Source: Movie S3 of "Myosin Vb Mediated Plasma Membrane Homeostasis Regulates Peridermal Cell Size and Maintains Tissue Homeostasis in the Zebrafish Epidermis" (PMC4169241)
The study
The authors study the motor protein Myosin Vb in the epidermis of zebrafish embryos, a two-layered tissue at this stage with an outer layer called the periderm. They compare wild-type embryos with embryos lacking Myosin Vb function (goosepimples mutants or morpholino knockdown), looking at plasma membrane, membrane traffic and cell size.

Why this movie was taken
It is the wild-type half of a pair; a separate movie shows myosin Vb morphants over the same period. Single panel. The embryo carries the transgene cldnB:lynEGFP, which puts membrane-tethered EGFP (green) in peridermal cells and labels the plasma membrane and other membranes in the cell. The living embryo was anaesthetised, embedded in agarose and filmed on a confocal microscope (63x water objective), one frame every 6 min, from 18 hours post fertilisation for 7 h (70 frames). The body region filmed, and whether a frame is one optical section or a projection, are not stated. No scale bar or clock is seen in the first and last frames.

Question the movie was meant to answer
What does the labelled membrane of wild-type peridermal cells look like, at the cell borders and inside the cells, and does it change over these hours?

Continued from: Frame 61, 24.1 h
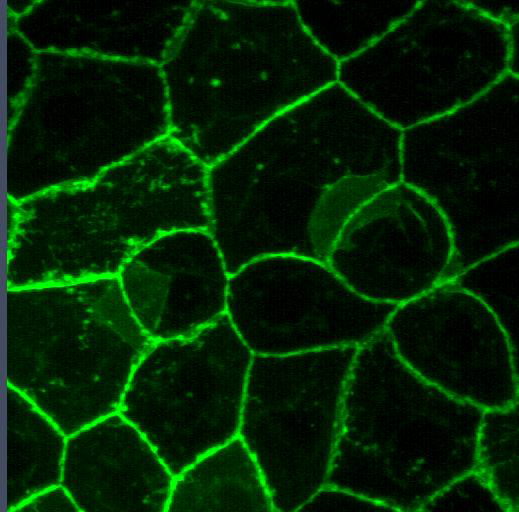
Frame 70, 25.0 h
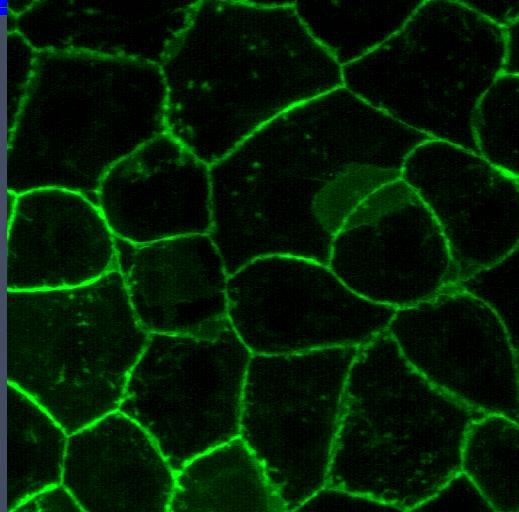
The lower cell completes mitosis, confirming the entry I inferred. Within 12 minutes its fringe gives way to mostly smooth borders around two rounded daughters, with neighbours wedged in at a compact contact. Its right daughter gathers scattered puncta into a lacy cluster by 24.3–24.5 h, while its sister shows little, so reassembly or inheritance of endosomes or Golgi looks unequal. The cluster is still bright at 24.9 h; its loss at 25.0 h comes in one frame in which the whole field dims, so it need not be dispersal.

Another periderm cell, just beyond the second body, repeats the sequence: puncta scatter and its borders fray by 24.5 h, a furrow indents at 24.7 h, and two smooth daughters meet at a bright knot soon after. The partly visible cell that frayed by 24.1 h has a smooth, rounded outline by 24.2–24.3 h, so it probably divided too. Redeploying folded membrane thus looks like a regular part of wild-type division. Beside it, below the second division's lower daughter, a further cell ends with frayed borders and scattered puncta and may be entering mitosis.

The first division's left daughter becomes four-sided, probably pulled by the lower cell's division, so shape recovery also depends on neighbours. Beneath it, the first body sends out ragged arms, withdraws its rear by 24.7 h, then spreads broadly, probably flattening. The second body stays astride its border.

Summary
The periderm seals the embryo as a sheet of flat polygonal cells, with lyn-EGFP label mostly at their borders and sparse puncta inside. From 18.0 h, borders frayed, folded and compacted within 6–12 minutes while junctions in view held, so membrane was reshaped without visible neighbour exchange. Internal bodies, probably endosomes or Golgi, gathered and dispersed. From the start, two faint bodies, probably motile cells, changed shape and crossed beneath intact borders.

Later, division dominated. One cell scattered its internal puncta and fringed its perimeter by 20.6 h, furrowed at 20.8 h and sealed by 20.9 h. The sequence recurred fully in view at about 22.1, 24.2 and 24.7 h, and probably in two cells partly in view, near 21.5 and 24.2 h. Each time the fringe gave way to mostly smooth borders around rounded daughters, with neighbours drawn in as wedges and the sheet apparently sealed. Folded membrane was probably redeployed onto the daughters' surfaces, and endosomal recycling could contribute, though neither was measured. Some daughters stayed rounded for hours, but others were pulled into a teardrop or a four-sided shape when a neighbour divided.

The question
In wild type, labelled membrane forms continuous borders, some thin and some broad or ragged, around mostly dark interiors holding puncta and occasional clusters (18.0, 18.9, 19.9 h). It changes constantly but locally. Fringing and dispersed puncta accompany mitosis (20.6–20.8 h), followed by smoother daughter borders. I see no steady, tissue-wide internal accumulation: bright spots cover about 0.5–1.6% of the interiors, fluctuating through the film and highest in its last frames, when some cells are dividing or fraying. Some broad borders of 18.0 h are thinner later, but the sheet drifts by about a third of the view before 21 h, which changes the cells in it, and the bright label fades by about a third by 24.9 h. A firm trend is therefore not possible.

The movie answers the descriptive question clearly, but the wider study only partly. Lyn-EGFP cannot identify compartments or measure trafficking. In the paired morphant movie several cells hold dense perinuclear puncta from the first frame, yet label level differs so much between cells that Myosin Vb's role needs a measured comparison.

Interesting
1. Periderm cells fringe their whole perimeter before furrowing, then smooth it. The folds may be a membrane reserve or retraction fibres left by rounding. At 30 h, periderm cells lose their apical actin ridges just before the furrow and rebuild them during cytokinesis (PMC4309568), so apical surface membrane may be another source. The sequence is well supported, its function uncertain. Three-dimensional imaging with histone and actin markers could measure surface area, and blocking Rab11 or Myosin Vb during mitosis could test recycling.

2. Faint bodies cross beneath intact borders (18.7, 19.9, 20.8, 25.0 h). One travels on under several cells; the other crosses one border early and later mostly probes. They may be early macrophages or other migratory cells, outlined by their own label or by displaced periderm membrane. I am fairly confident of underlying cells, not of their identity. Optical sections with macrophage and basal-cell reporters, or macrophage depletion, would test this.

3. One cell kept a lacy internal cluster from 21.4 h until it scattered at mitosis near 24.1 h, and one daughter then held a cluster until at least 24.9 h. Mitosis may scatter stored membrane and partition it unequally. Confidence is moderate for dispersal, low for inequality. Rab11 and Golgi markers, followed through many divisions, could distinguish these compartments and quantify inheritance.

